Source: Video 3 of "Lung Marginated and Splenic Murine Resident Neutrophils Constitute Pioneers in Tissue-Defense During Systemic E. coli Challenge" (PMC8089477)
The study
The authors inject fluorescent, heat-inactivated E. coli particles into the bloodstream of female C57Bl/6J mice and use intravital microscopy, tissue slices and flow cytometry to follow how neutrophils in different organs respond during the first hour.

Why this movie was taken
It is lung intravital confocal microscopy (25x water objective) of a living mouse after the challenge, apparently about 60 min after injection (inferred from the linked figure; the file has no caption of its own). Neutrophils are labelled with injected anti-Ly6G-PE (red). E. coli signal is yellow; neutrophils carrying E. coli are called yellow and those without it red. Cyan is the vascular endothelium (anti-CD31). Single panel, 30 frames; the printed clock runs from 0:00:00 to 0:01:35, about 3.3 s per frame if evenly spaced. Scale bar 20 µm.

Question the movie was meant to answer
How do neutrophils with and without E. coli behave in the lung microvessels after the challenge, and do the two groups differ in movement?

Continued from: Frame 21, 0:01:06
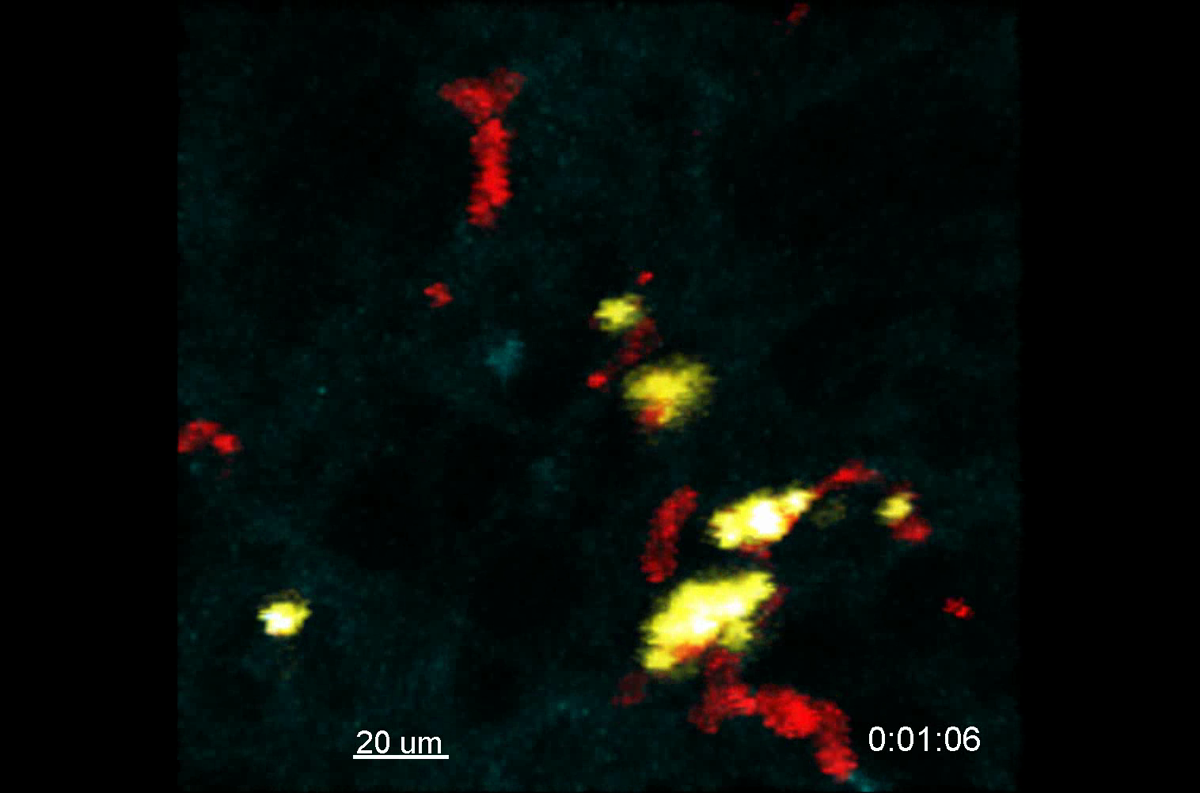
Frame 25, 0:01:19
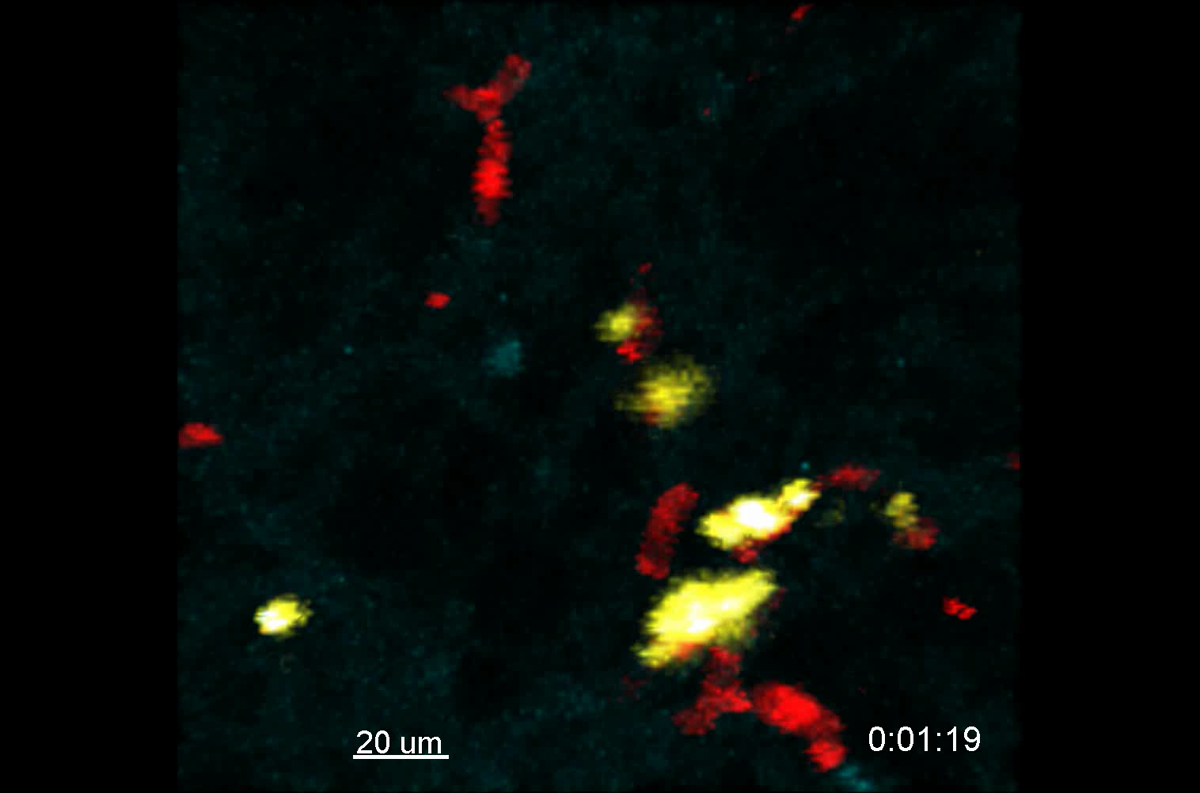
The small neutrophil near the two dim bacterial deposits hauls in its rear: the tail knob advances about 9 µm in 13 seconds (roughly 40 µm/min) in successive steps, while the front gains less ground, so the cell compacts. That fits a cell releasing rear adhesions and contracting its tail. It now overlaps the flank of the smaller deposit in projection, but has not visibly taken up or carried off bacteria.

The E. coli-bearing tip of the string also changes: its Ly6G-positive body moves about 4 µm further outward, and the deposit behind it draws out and pinches into two lobes. A moving neutrophil may be stretching its cargo along its length, or two carriers may be parting. On the string's underside, Ly6G broadens into the roughly 5 µm gap toward the mass, perhaps as a protrusion.

Other bacteria-free neutrophils also reshape. The outer cell of the upper pair sharpens into a Y, with one arm about 4 µm longer, probably probing two branches. The far rod's rear resumes its advance by about 4 µm. Near the lower edge, a dark gap strengthens the two-cell reading. The large mass and compact deposit stay anchored, and the bacteria-free rod beside the string remains the stationary exception.

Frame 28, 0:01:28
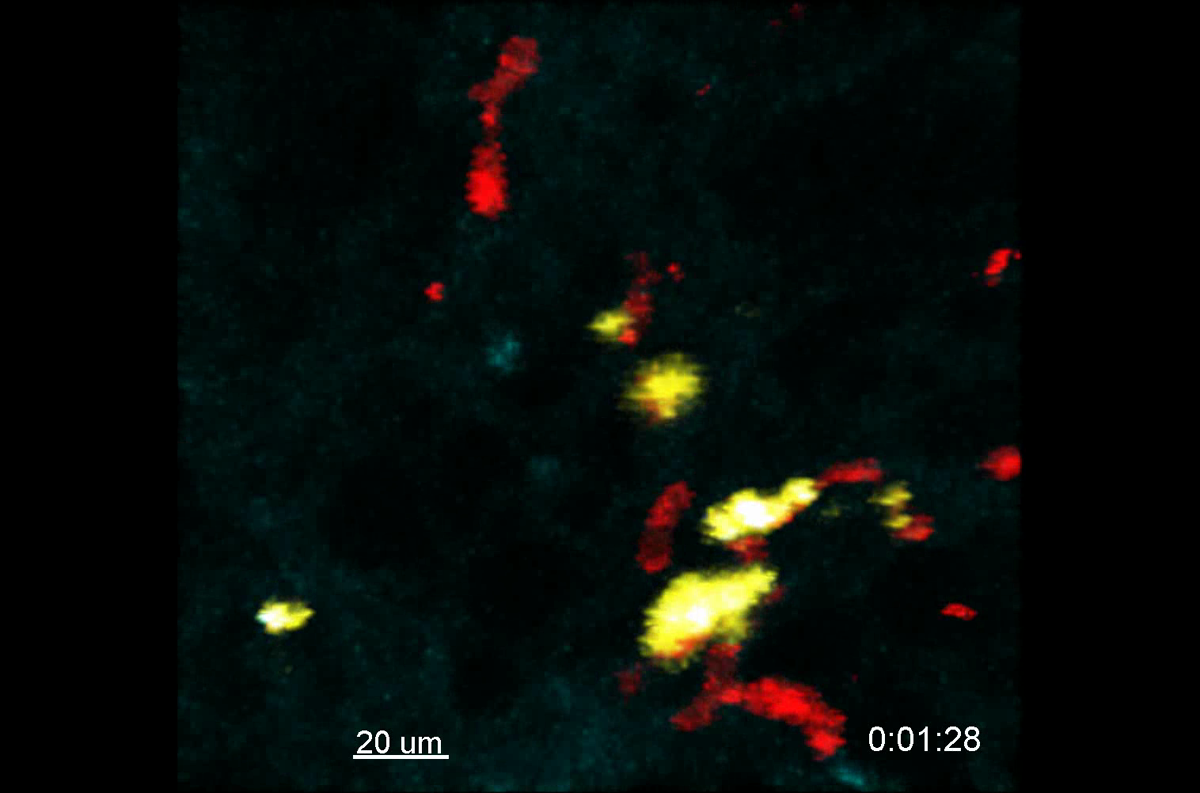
Neutrophils without visible E. coli are now trafficking through the field, while the main bacterial loads stay put. The far rod's rear speeds up and crosses the field edge, covering at least 9 µm in 9 seconds (about 60 µm/min), several times the average reported for crawling lung neutrophils, so flow probably helps. On the opposite side, another bacteria-free cell enters in even steps of about 2 µm per frame (roughly 35–40 µm/min). It comes in where an earlier cell left, along the same line but in the opposite direction. Steady one-way flow cannot explain both, so active crawling or a reversal of flow is likely. A second cell on that side appears suddenly at 0:01:28, probably delivered by flow or from another depth.

The outer cell of the upper pair withdraws its side arm and shifts its mass into the other, probably settling on one capillary branch. The small cell beside the smaller dim deposit lengthens beyond it, still without visible uptake. Near the lower edge the dark gap closes, so it no longer supports two cells so clearly.

At the string's tip, the deposit's inner lobe edges about 2 µm back toward the bridge while the outer lobe stays with the Ly6G-positive body. The bacteria-free rod beside the string remains stationary, so lacking visible bacteria does not guarantee movement.

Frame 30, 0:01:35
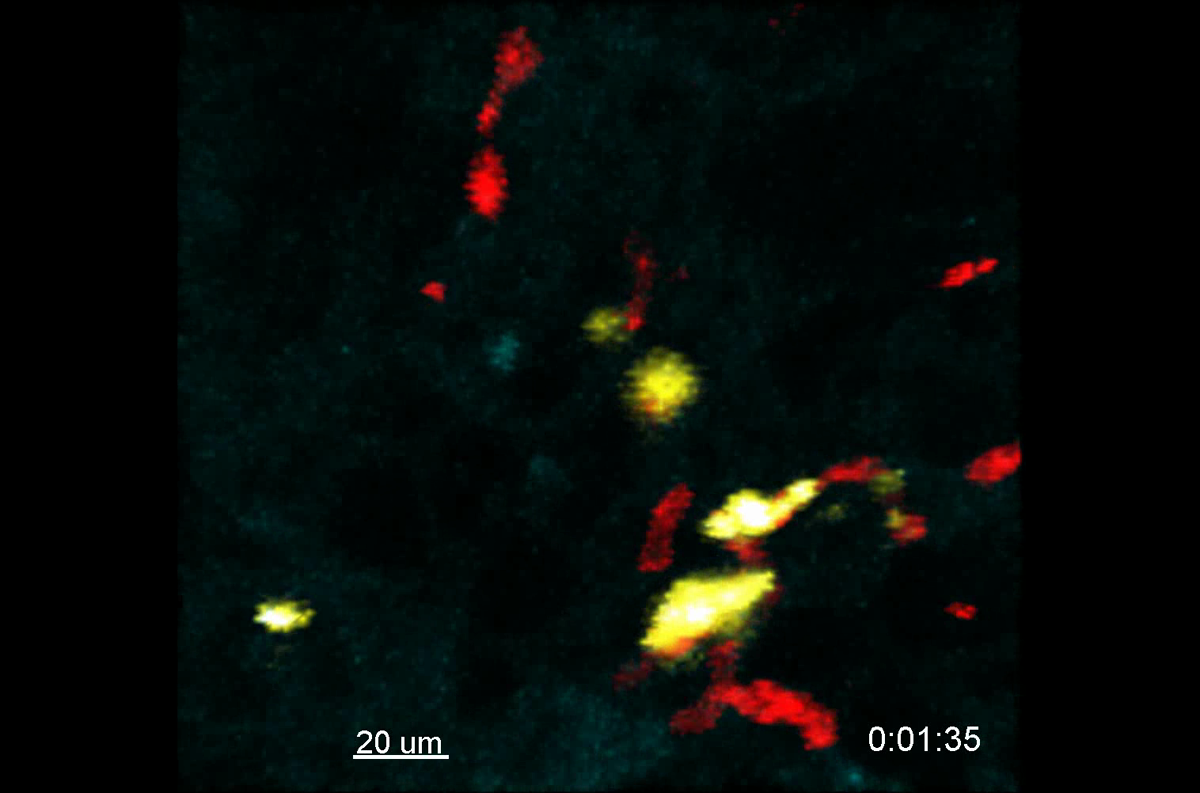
Neutrophils without visible E. coli keep moving through the capillary mesh to the end, while the largest bacterial loads hold their places. The cell that had appeared suddenly at the field edge sends its front about 9 µm inward in 7 seconds (roughly 75 µm/min). A small Ly6G spot shows ahead of the body first, then both merge into a rod. That speed is closer to the 1.5 µm/s reported for neutrophils traversing lung capillaries (PMC7683517) than to crawling, so flow probably assists. Its neighbour enters more slowly, by about 3 µm. The upper pair parts as a gap opens along its thin neck.

The small cell near the two dim deposits moves on, its front gaining about 4 µm and its rear about 3 µm, and carries off no visible bacteria. That favours passage over capture.

At the string's tip, the two E. coli lobes separate: the inner one moves about 4 µm back to meet the bridge, while the outer one stays with the Ly6G-positive body. The cargo may be shared between two cells, or spread along one stretched cell.

Overall, the largest bacterial loads are the least mobile here. But this E. coli-bearing tip moved and reshaped, and the bacteria-free rod stayed still, so the movie shows an association, not that bacterial uptake causes arrest.

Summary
Lung capillaries are often narrower than a neutrophil, so these cells deform, grip endothelium and pause rather than flowing freely. That is known from other work; CD31 is too faint here to trace the vessels. Over 95 seconds, neutrophils without visible E. coli were the more active. The far rod travelled and reshaped from 0:00:13, paused near 0:01:06, then crossed the field edge by 0:01:28. The small cell beside the dim deposits passed between them from 0:00:59 to 0:01:35, carrying off no visible bacteria. Each averaged about 16–18 µm/min, somewhat above the roughly 10 µm/min reported for lung neutrophils after airway LPS or E. coli particles (PMC7683517), with bursts of 30–60 µm/min; crawling with some help from flow fits. Two hops, by 0:00:16 and 0:00:46, reached about 150–200 µm/min and were probably flow-driven. One cell entered near the end along the line by which another had left, so movement did not follow one steady flow. The large mass, compact deposit and main string stayed anchored. The string's E. coli-bearing tip did not: its deposit moved about 7 µm by 0:00:49, a Ly6G-positive front then reached about 11 µm further out between 0:00:36 and 0:01:12 (near 18 µm/min), and its E. coli divided into two lobes by 0:01:19.

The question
The movie answers this partly. Neutrophils without visible E. coli crawled, hopped, branched, entered and left, while the largest bacterial loads barely moved. Across about 66 seconds, bacterial signal still overlapped its former place by roughly 80%, against about 45% for Ly6G signal without bacteria. The groups overlap, however. The bacteria-free rod beside the string stayed still throughout, whereas the E. coli-bearing tip advanced at a pace similar to the crawlers' average. Few carriers are present, the compact deposit shows no Ly6G and so says nothing about neutrophils, and a single field over 95 seconds cannot give a population difference. Uptake might reduce motility, but already arrested cells might instead capture more bacteria, or large clusters might simply wedge. The movie shows an association, not cause, and cannot distinguish engulfed from surface-bound bacteria.

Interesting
1. Some bacterial signal lacks clear Ly6G, and the centre of the smaller dim deposit shifts by about 13 µm between 0:00:00 and 0:01:35. Monocytes, other phagocytes, endothelium or loose particle clumps may hold it. I am confident of the shift, not of the carrier. Adding monocyte, macrophage and platelet markers would test this.

2. Neutrophils seem to choose between branches: the far rod forks at 0:00:43 and loses an arm by 0:00:59, while the outer upper cell forms a Y at 0:01:19 and commits by 0:01:28. Competing actin fronts could do this, or flow could. Confidence is moderate; a plasma tracer, an actin reporter and integrin blockade would help separate them.

3. Ly6G-positive processes approach the large mass from two sides: a neutrophil's limb remains against it in projection from about 0:00:59, and Ly6G on the string's underside broadens toward it by 0:01:19. They could be sampling bacteria, joining a cluster or merely confined. Confidence in true contact is low. Fast z-stacks, with a pH-sensitive E. coli label for uptake, would test it.

